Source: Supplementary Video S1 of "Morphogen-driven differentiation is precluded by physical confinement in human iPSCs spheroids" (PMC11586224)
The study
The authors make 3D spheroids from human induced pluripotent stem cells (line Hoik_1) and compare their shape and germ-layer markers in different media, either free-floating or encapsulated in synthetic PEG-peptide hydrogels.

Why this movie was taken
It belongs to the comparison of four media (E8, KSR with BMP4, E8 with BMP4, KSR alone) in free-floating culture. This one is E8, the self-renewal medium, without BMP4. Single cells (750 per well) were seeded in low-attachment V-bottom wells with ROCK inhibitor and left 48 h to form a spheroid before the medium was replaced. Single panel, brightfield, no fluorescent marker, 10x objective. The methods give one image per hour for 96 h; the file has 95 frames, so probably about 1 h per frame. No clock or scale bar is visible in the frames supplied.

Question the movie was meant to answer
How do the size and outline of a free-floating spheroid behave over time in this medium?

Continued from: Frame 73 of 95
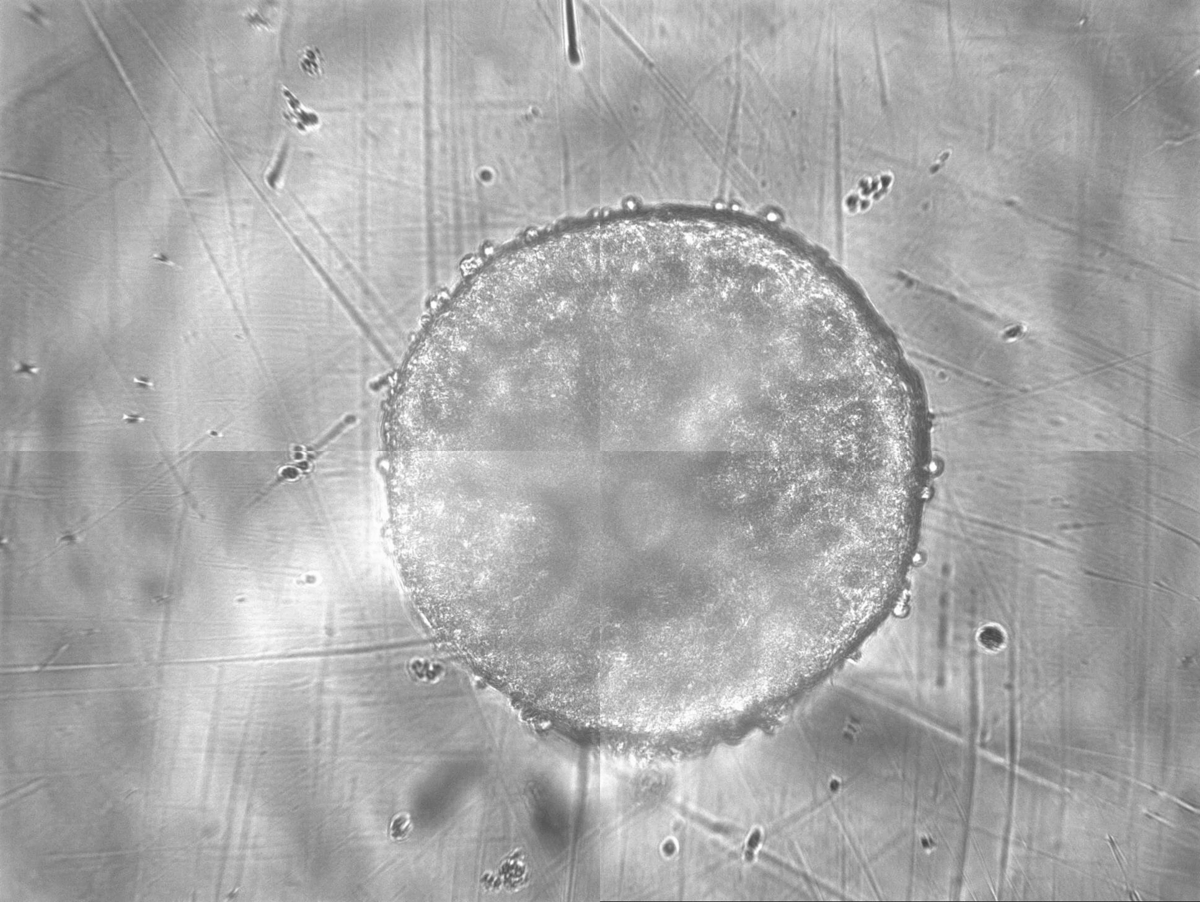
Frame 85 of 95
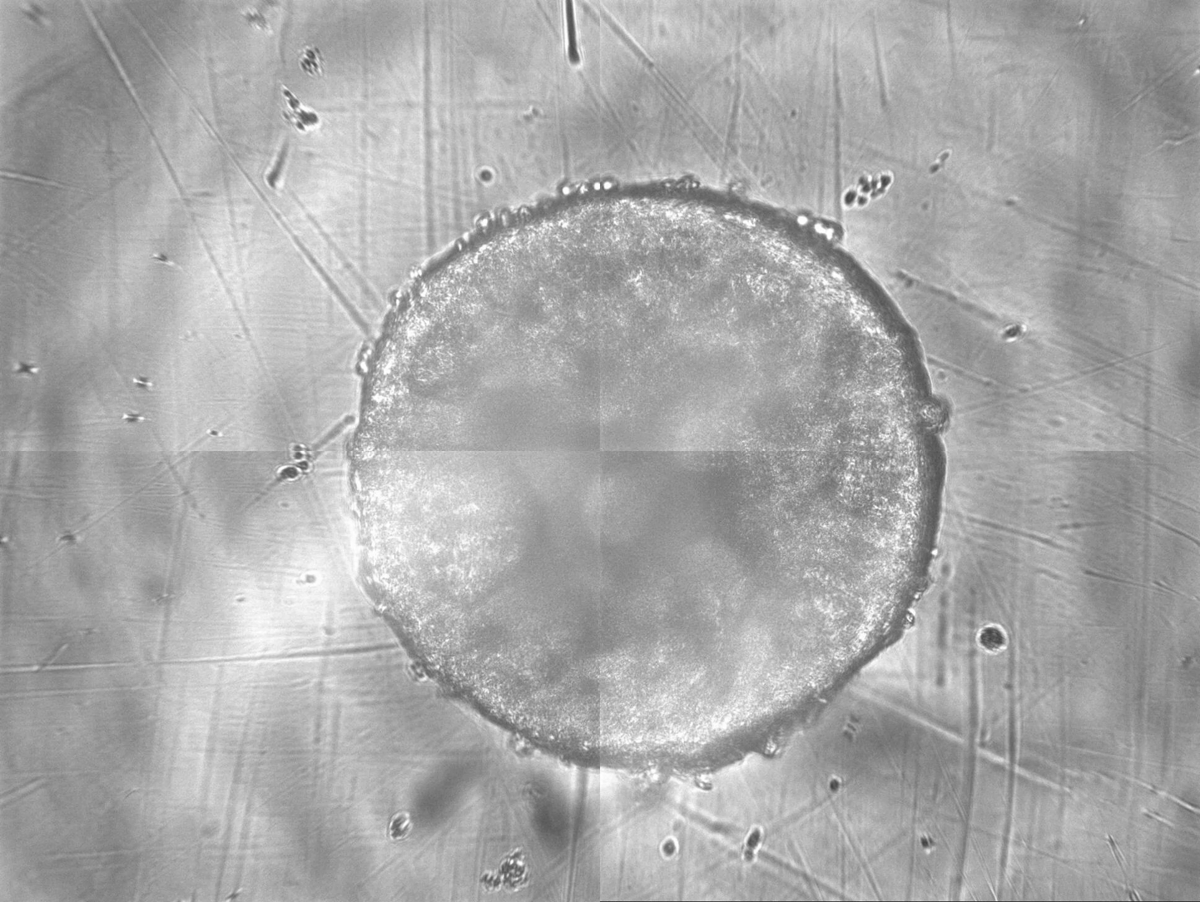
The spheroid is still growing evenly and stays almost circular: its mean diameter lengthens by about 8%, adding roughly 17% in projected area. If thickness keeps pace, volume rises by a little over a quarter in the probable 12 hours, so relative growth continues to fall while the diameter advances steadily. That pattern could arise if well-supplied outer cells proliferate most, as in many large spheroids, but dividing cells are not resolved here.

The whole spheroid rocks within the well: its outer tissue and the cells studding the rim turn together by about 9° by frame 75, swing back by about 12° by frame 79, then forward again by about 8°. Such reversals fit a free body nudged by medium movement, or shifting its resting point, better than directed migration. The outline turns slightly uneven around frames 77–81, then rounds again; adhesion and surface tension may be smoothing local bulges, or the turning may bring different profiles into view. The edge reaches a stationary clump on one lower flank. On the opposite side, a small cluster persists from about frame 77 and ends partly sunk into the rim, either being incorporated or extruded.

Central detail blurs while the outer zone stays granular, probably because thicker tissue scatters more light. The off-centre pale patch is no longer distinct, which weakens the lumen interpretation; neither change demonstrates a dying core.

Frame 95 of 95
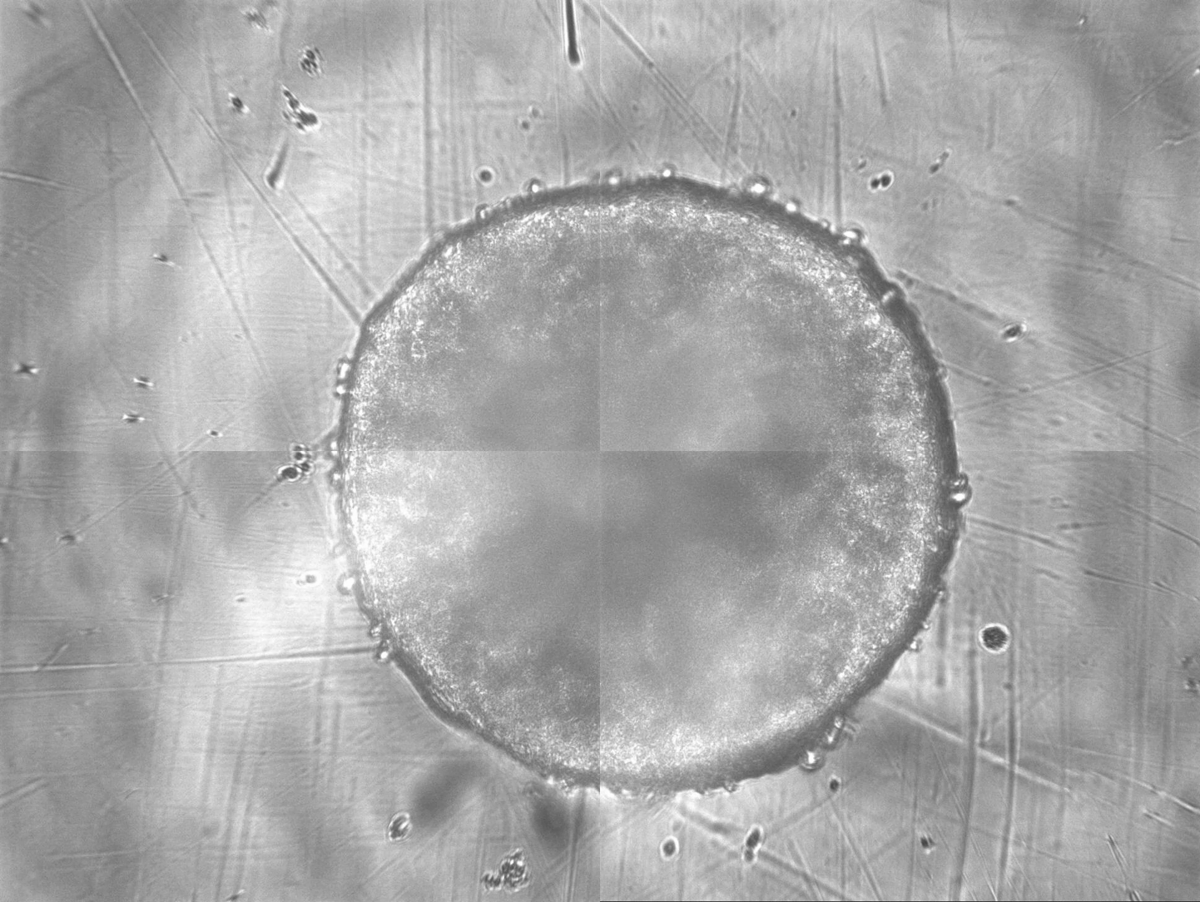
The spheroid is still growing, but more slowly, and holds its near-circular outline. Its diameter lengthens by about 5%, adding roughly 10% in projected area; if thickness keeps pace, volume rises about 16% over the probable 10 hours. The diameter itself now advances more slowly than before. Compared with the first frame, diameter has grown about 2.3–2.4-fold, implying roughly a 13-fold volume gain, or nearly four doublings. The late slowdown may reflect limited diffusion or depleted medium, but flattening would also distort the estimate. In other V-bottom cultures, one human iPSC line likewise slowed late after brief ROCK inhibition but not under continued inhibition, and its aggregates carried a peripheral collagen I and phospho-myosin zone thought to restrain division [PMC9687832]; whether that applies here is unknown.

From about frame 90 the tissue turns mainly in one direction, by roughly 15–20° in all, carrying the small cluster in the rim round with it. The cluster changes shape but stays attached and compact to the end, so its movement is largely the spheroid's rotation rather than crawling or shedding. Other rounded cells persist individually, and local flattening along the upper flanks stays shallow, as expected if adhesion and tension resist bulges. A free clump nearby drops from about eight cells to two between frames 89 and 90, probably by drifting or joining the margin.

Central detail keeps fading without a distinct lumen, consistent with thickening tissue. E8 alone thus supports sustained, rounded growth here; brightfield cannot show whether the cells remain pluripotent.

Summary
Human iPSCs grow here as one cohesive mass. Division probably adds volume, while cell–cell adhesion and cortical tension, known from other work to round aggregates, probably keep it circular. At frame 1 the spheroid is already compact, with a scalloped margin. By frame 14 (about 13 h, if frames are hourly) loose rounded cells form an asymmetric collar around a modestly enlarged core. The collar thins by frame 26 and is nearly gone by frame 50 (about 49 h), as the advancing core covers, hides or reincorporates the cells, or they disintegrate or drift off. A continuous rim then bounds most of the tissue, studded with single rounded cells. The spheroid widens through frames 73 and 95 (about 72 and 94 h), and from about frame 72 it visibly turns back and forth as one unanchored body. End to end, diameter rises about 2.3–2.4-fold. If thickness keeps pace, volume rises roughly 12–14-fold, nearly four doublings. Relative growth slows late.

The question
In E8 without BMP4, the free-floating spheroid enlarges throughout and stays close to round, while its initially ragged outline becomes smoother. Frames 1, 14, 50, 73 and 95 show this: projected area grows more than fivefold, the slight broadening at frames 14 and 61 is temporary, and no lasting bud or elongation appears. Small rounded cells and shallow flattened stretches remain at frame 95. For this spheroid, the movie answers the size and outline question clearly in projection. It answers only partly for the medium: there is one spheroid, no scale bar and no view of thickness. Of the three companion movies, whose files do not name their medium, two spheroids bud or elongate strongly, while the third stays near-round but widens only about 1.5-fold. Sustained growth together with a round outline therefore sets this one apart, though with one spheroid per movie, chance differences remain possible.

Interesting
The collar of loose cells appears by frame 14 and disappears by frame 50. It assembles before free cells in the visible well become scarce, so it could be shed, dying cells, perhaps after ROCK inhibitor removal, or late arrivals from higher up that later join. Its rise and loss are certain; the fate is not. The near-round companion spheroid also gains and largely loses a collar, but later, so this is not unique to one movie. Sparse labelling with a caspase reporter, with and without continued inhibitor, would test this.

Diameter advances fairly steadily between frames 14 and 73, then slows. Estimated volume doubling lengthens from about 20 h (frames 14–50) to about 40 h (frames 73–95). Outer-zone proliferation, nutrient limits or flattening could explain it. So could a contractile, collagen-rich outer shell, proposed for another iPSC line whose late slowdown was absent under continued ROCK inhibition [PMC9687832]. I am moderately confident of the slowing, not its cause. EdU and hypoxia staining of sections, side-view imaging, medium replenishment and prolonged inhibitor would separate these.

The off-centre ring at frame 50 is lost by frame 61, and a pale patch at frame 73 later fades. A transient lumen is possible, but a surface fold or optical effect is at least as likely. Confocal imaging of podocalyxin, ZO-1 and actin would decide, and would test whether the rim is epithelial.

